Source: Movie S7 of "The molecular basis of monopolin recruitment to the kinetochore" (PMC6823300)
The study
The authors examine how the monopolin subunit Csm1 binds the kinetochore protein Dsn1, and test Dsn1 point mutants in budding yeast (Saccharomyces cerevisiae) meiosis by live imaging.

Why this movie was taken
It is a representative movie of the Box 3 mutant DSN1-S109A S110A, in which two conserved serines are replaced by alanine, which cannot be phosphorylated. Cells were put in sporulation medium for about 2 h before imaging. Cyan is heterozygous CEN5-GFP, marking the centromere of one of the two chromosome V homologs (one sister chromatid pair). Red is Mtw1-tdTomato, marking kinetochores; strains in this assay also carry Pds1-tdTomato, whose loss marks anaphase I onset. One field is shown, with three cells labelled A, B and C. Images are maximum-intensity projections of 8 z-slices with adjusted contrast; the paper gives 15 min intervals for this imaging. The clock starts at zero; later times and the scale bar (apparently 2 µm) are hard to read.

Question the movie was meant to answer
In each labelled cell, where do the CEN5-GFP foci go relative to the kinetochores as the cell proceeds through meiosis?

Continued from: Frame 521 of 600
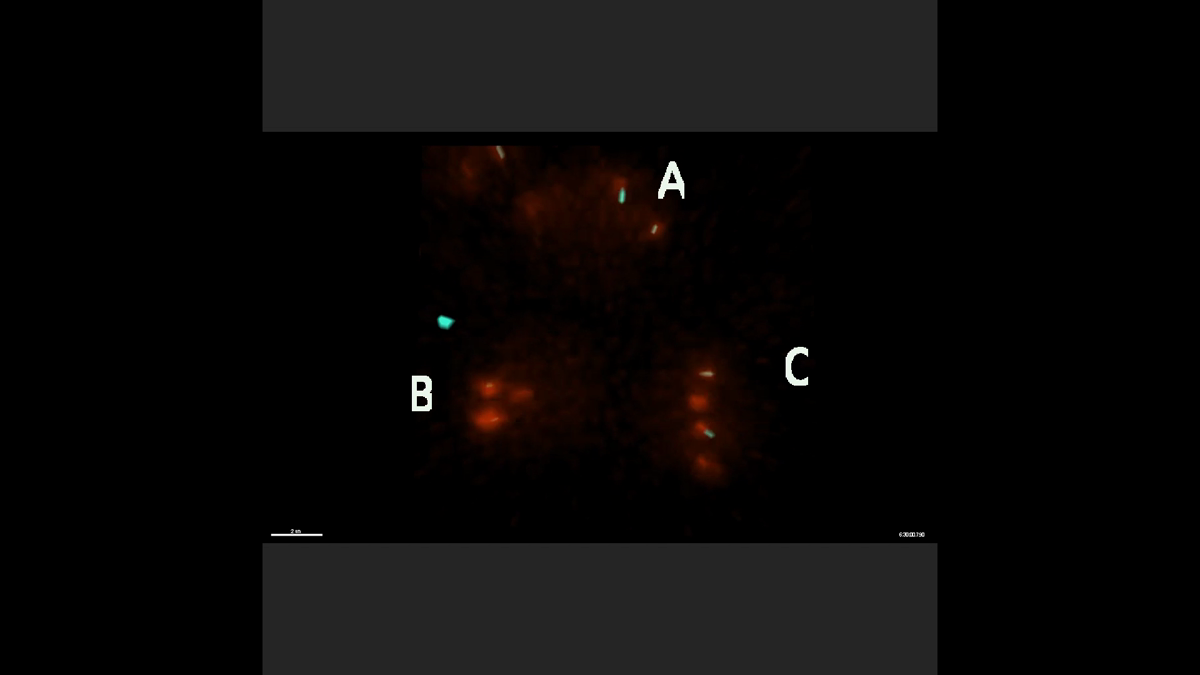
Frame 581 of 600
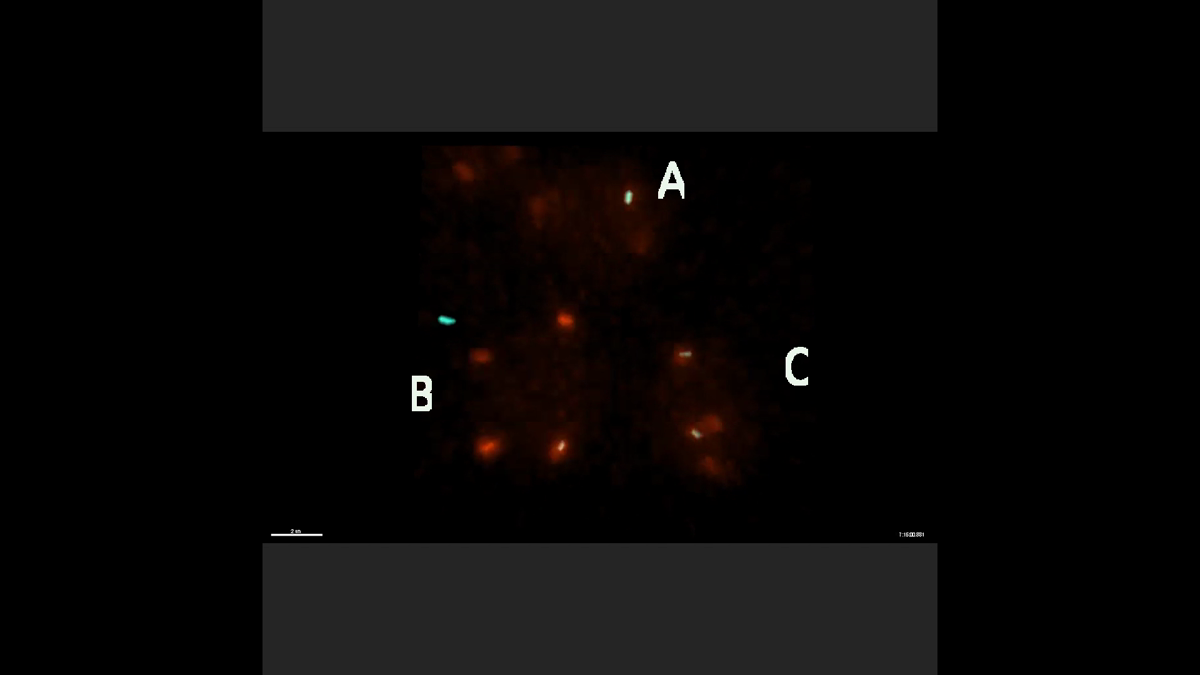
Cell B's kinetochores have now gone through a full-length division. At 6 h 45 min its four Mtw1 lobes were still packed within about 2 µm, with CEN5 visible on only one. By 7 h the kinetochores lay in two pairs about 3.6 µm apart, and by about 7 h 15 min they form four masses, with neighbours 3 to 5 µm apart. Two roughly parallel spindles probably elongated, then the products spread within the ascus. This is the only wide separation B has shown. It fits anaphase II after a short anaphase I, but also a single division on two spindles after a stalled meiosis I, as seen when Dsn1 cannot bind Csm1 (PMC3701701).

Only one of B's four masses carries visible CEN5. Its sister may lie outside the imaged depth, but both could have gone to one product. B's sister segregation is therefore unscored: the final distribution is incomplete, and two distinct division attempts cannot be identified with confidence.

C retains CEN5 in two products. A's two foci came within about 0.7 µm at 7 h, and one is now missing, probably through overlap or movement in depth.

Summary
In meiosis I, monopolin should bind Dsn1 and clamp sister kinetochores so that both face one pole. Separase then cuts arm cohesin to part the homologs, while pericentromeric cohesin holds sisters together until meiosis II. With Dsn1 S109 and S110 unable to be phosphorylated, the three cells behaved differently.

Cell A entered anaphase I by about 30 min with its CEN5 sisters apart, one lagging. By 45 min each Mtw1 mass carried one, and four masses were present by 1 h 15 min.

Cell C divided by 2 h. Its CEN5 signal stayed with one mass, separated reversibly into two foci from 2 h 30 min, and parted to about 4 µm by 3 h 15 min, in anaphase II.

Cell B waited longest. Two masses, with CEN5 on one, appeared by 4 h 45 min but never lay more than about 2 µm apart. Four lobes then stayed closely packed, with two CEN5 foci briefly on the labelled mass at 5 h 45 min. Its only wide separation came by 7 h, and four masses were clear at 7 h 15 min.

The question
The movie answers the question for two cells. In A, the sisters went to opposite kinetochore masses at meiosis I (frames 41 and 61, still separate at 81), which is the clearest result. In C, both sisters probably went to one mass (frames 181, 201 and 241), then to opposite masses at meiosis II (frames 261 and 281). B is best left unscored, as it is in the movie's own legend, because two distinct divisions cannot be identified. CEN5 stayed on one of two masses (frame 421), which would fit co-segregation if that was anaphase I, but only one of four final masses shows CEN5 (frame 581). Final four-mass frames alone cannot distinguish A from C. Three cells, without a wild-type control here, cannot give a mis-segregation rate or prove that the mutation caused A's split.

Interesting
1. The mutant outcome varies between cells: A split its sisters, whereas C probably did not. In the study's phosphomimetic S109D S110D movie, all three cells sent CEN5 to one mass at the first division. Residual Csm1–Dsn1 binding in the alanine mutant may leave clamping near a threshold. I am fairly confident of the difference and unsure of the cause. Scoring many cells alongside wild-type and csm1Δ strains, with Csm1 kinetochore levels measured, would test this.

2. A's sisters lost more than mono-orientation. In other work, sisters that lose mono-orientation but keep pericentromeric cohesin stay within 2 µm in anaphase I, and separate further only if cohesion also fails (PMC6547162). A's foci were 2.1 µm apart with one lagging, then about 3 µm, so protected cohesion may have resisted and then given way. The separating and rejoining of C's sisters, as probably in B, fits cohesin still holding against spindle pull. I am fairly confident for C, less for A and B. Faster imaging with Rec8 and spindle pole markers, with and without Sgo1, would test it.

3. B may have stalled at meiosis I. Cells lacking Dsn1's Csm1-binding region often fail to divide after Pds1 loss, form two spindles in one nucleus and split once into four (PMC3701701). B's closely packed lobes for about two hours, then one wide separation, would fit, but so would a tilted or missed anaphase I. Light damage could also slow it: the interval between divisions was about 45 min in A and 75 min in C, against roughly 30 to 60 min in the phosphomimetic movie. I have low confidence. Spindle pole and nuclear envelope markers, with lower light doses, could separate these.

